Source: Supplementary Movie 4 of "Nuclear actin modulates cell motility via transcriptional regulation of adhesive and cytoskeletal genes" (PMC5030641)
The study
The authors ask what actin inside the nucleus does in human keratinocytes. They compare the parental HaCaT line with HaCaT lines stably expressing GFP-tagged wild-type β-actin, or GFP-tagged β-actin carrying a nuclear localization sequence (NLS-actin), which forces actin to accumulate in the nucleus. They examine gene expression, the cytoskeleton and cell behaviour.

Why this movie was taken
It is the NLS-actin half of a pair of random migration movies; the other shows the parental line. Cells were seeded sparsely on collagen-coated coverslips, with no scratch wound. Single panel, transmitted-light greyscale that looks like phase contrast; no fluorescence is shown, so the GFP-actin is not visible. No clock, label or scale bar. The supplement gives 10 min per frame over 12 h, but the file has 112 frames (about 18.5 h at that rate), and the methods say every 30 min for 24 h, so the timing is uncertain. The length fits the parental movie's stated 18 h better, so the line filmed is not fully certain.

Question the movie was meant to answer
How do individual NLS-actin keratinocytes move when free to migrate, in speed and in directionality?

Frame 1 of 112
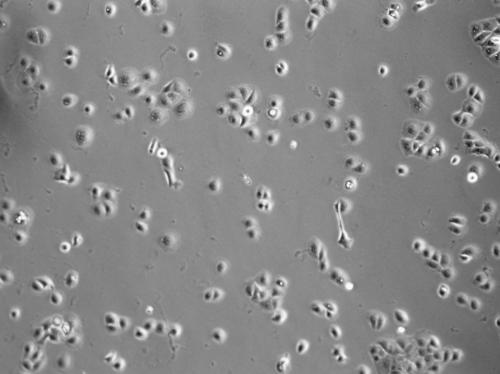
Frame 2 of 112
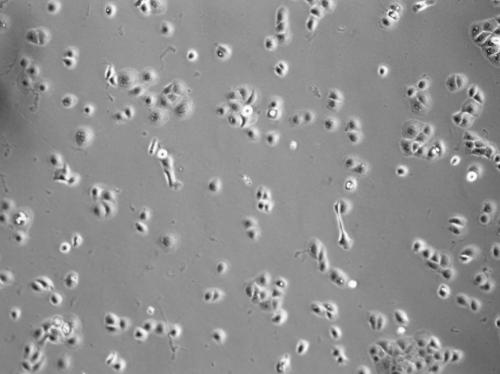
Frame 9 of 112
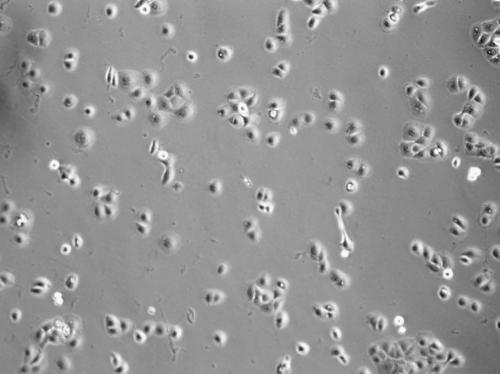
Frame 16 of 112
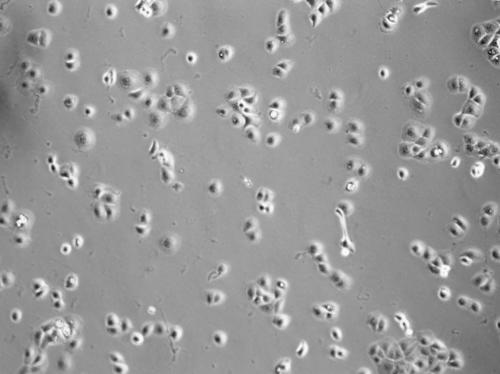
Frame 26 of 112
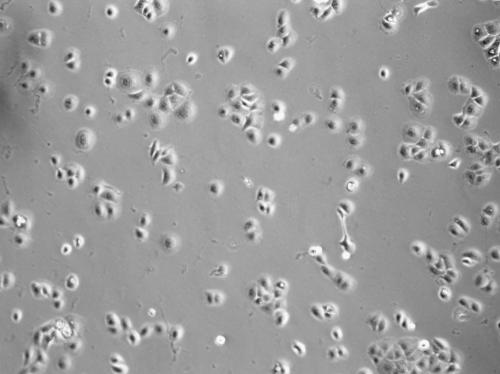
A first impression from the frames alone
A round cell makes a stop-and-go round trip between cells before attaching. The cell starts at the chain's end, reaches the stretched cell's fanned end by frame 7 and rests there until about 26. It then returns close to its original chain end by 35, stops again in the open at 42-45, elongates at 48-51 and wedges against a pair by 54. The notes record the legs but not that it returns almost to its start. Steady one-way drift would not do this; back-and-forth fluid flow, an invisible tether, or weakly adhesive amoeboid crawling could. It covers several of its own diameters while spread cells stay put, so it is the fastest obvious mover here, and its later elongation shows it is probably alive.

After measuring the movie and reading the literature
Loose skin cell drifts, parks, then attaches
One round, barely attached skin cell travels about four cell widths to a neighbour, sits there for about twenty frames, travels back past where it began, then flattens and joins a pair of cells; moving medium probably carried it outward, but what moved it back was not shown.

One small round cell, unspread among flattened keratinocytes, does what the first reader described. It leaves the end of a cell chain and moves 33.5 px (about four of its diameters) in frames 1-7 to the fanned end of a stretched cell. It stays there until 26, then travels 64 px in 15 frames, passing 12 px from its starting point at frame 35 and overshooting it. It stops in the open at 42, flattens from 45, elongates, rounds up briefly, and is against a neighbouring pair by 54. By eye it stays there to the end. Stage shift is too small to matter, and no other compact bright body of 62 tracks has comparable travel, though that tracker misses dimmer bodies.

What moves it was tested only with tracers already in the movie, and the answer differs for the two legs. For the return leg no tracer moved with it, and the other bright bodies did not travel with it. The debris tracker was insensitive, so this neither supports flow nor excludes it. For the outbound leg one other round body, about 150 px away and still at first, moves up in the same frames 3-7 and stops when it meets a cell pair. It moves at half the speed, its sideways motion does not match, and nine other tracked bodies, attached cells among them, stay put. Afterwards, while the cell is parked, one piece of debris moves up and then a fainter one moves right. So medium near the substrate does move fast enough and its direction changes, but flow is measured beside only one leg.

Seen: the two legs, two stops, flattening and joining. Inferred: passive transport of an unattached cell that ends on attachment. I put this at about 80% for the outbound leg and 65% for the whole trip. The shape is round without visible protrusions in transit, and movement ends as it flattens. A round body in the NLS-actin scratch movie also moves in stops and starts, again without a tracer. Crawling during the return remains possible, at about one in five. A tether fits poorly because of the overshoot. The last few pixels to the pair are probably active or a pull by contact.

The paper's text passages, Figure 4 and supplement legends do not mention such cells. Interrupted spreading with re-rounding is known in untreated MCF10A cells (PMC4072770); only the out-and-back trip is left as new. It is one cell, with uncertain timing and cell line, so nothing here bears on nuclear actin. In practice, displacement of such unspread cells should not be counted as migration without a check for flow.

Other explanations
1. Weakly adhesive crawling, at least in leg 2 (about 20%). For: leg 2 is straight, lasts 15 frames, has no tracer beside it, and the cell later spreads. Against: leg 1 coincides with another body's motion; no bleb, tail or polarity is visible at this resolution (which could not show small blebs); motion ends on spreading. The test, 10-30 s imaging with inhibitors, cannot be run here.
2. Invisible tether or recoil (about 5%). For: it leaves and comes back. Against: leg 2 follows a different path and overshoots the start by about 28 px; no thread is seen.
3. Unbiased wandering (under 3%). Against: net 63.8 px against a 99.9th percentile of 48.7 px for independent directions. This does not exclude a persistent crawler.
4. Stage drift or swapped cells (under 3%). Against: shift between neighbouring frames is at most 0.5 px (frames 1-61), neighbours stay still, and no similar body comes near.
The remaining few per cent: mixed or other causes, such as a push by the neighbouring cells.

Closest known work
Nearest opened: PMC4072770 (passages). In phase contrast, about 10% of untreated MCF10A epithelial cells interrupt spreading by retraction and rounding. Same: partial spreading, re-rounding, then renewed spreading, as in frames 45-57. Differs: other cell type, no travel. What is left as new is one anecdote: the out-and-back trip before attachment.
PMC6032280 (passages): HaCaT adhesion, spreading and trajectories. Same: cell line and type of assay. Differs: nothing on loose cells in the passages read.
PMC4328143 (abstract opening only): persistent stable-bleb cells with polarised shape. Differs: no polarised shape visible here.
Searches gave no paper on flow-carried loose cells; that medium flow moves settled cells is general laboratory knowledge, not tested here.

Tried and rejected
Threshold tracking of the target merged with its neighbour's bright edge; replaced by seeded centroids and checked with an unseeded tracker. A mobile track in Movie 3 was a dividing cell. Automatic debris tracking failed at first with an error; rerun, it gave mostly cell-shape changes and missed the debris visible by eye, so finding no tracer in leg 2 is weak evidence of absence. The debris was then followed from seeded positions. A downward hit at (438,267), frames 38-46, was a change within a colony. The parked cell did not ride with the stretched cell's dark fan (r=-0.73 in x, 0.09 in y).

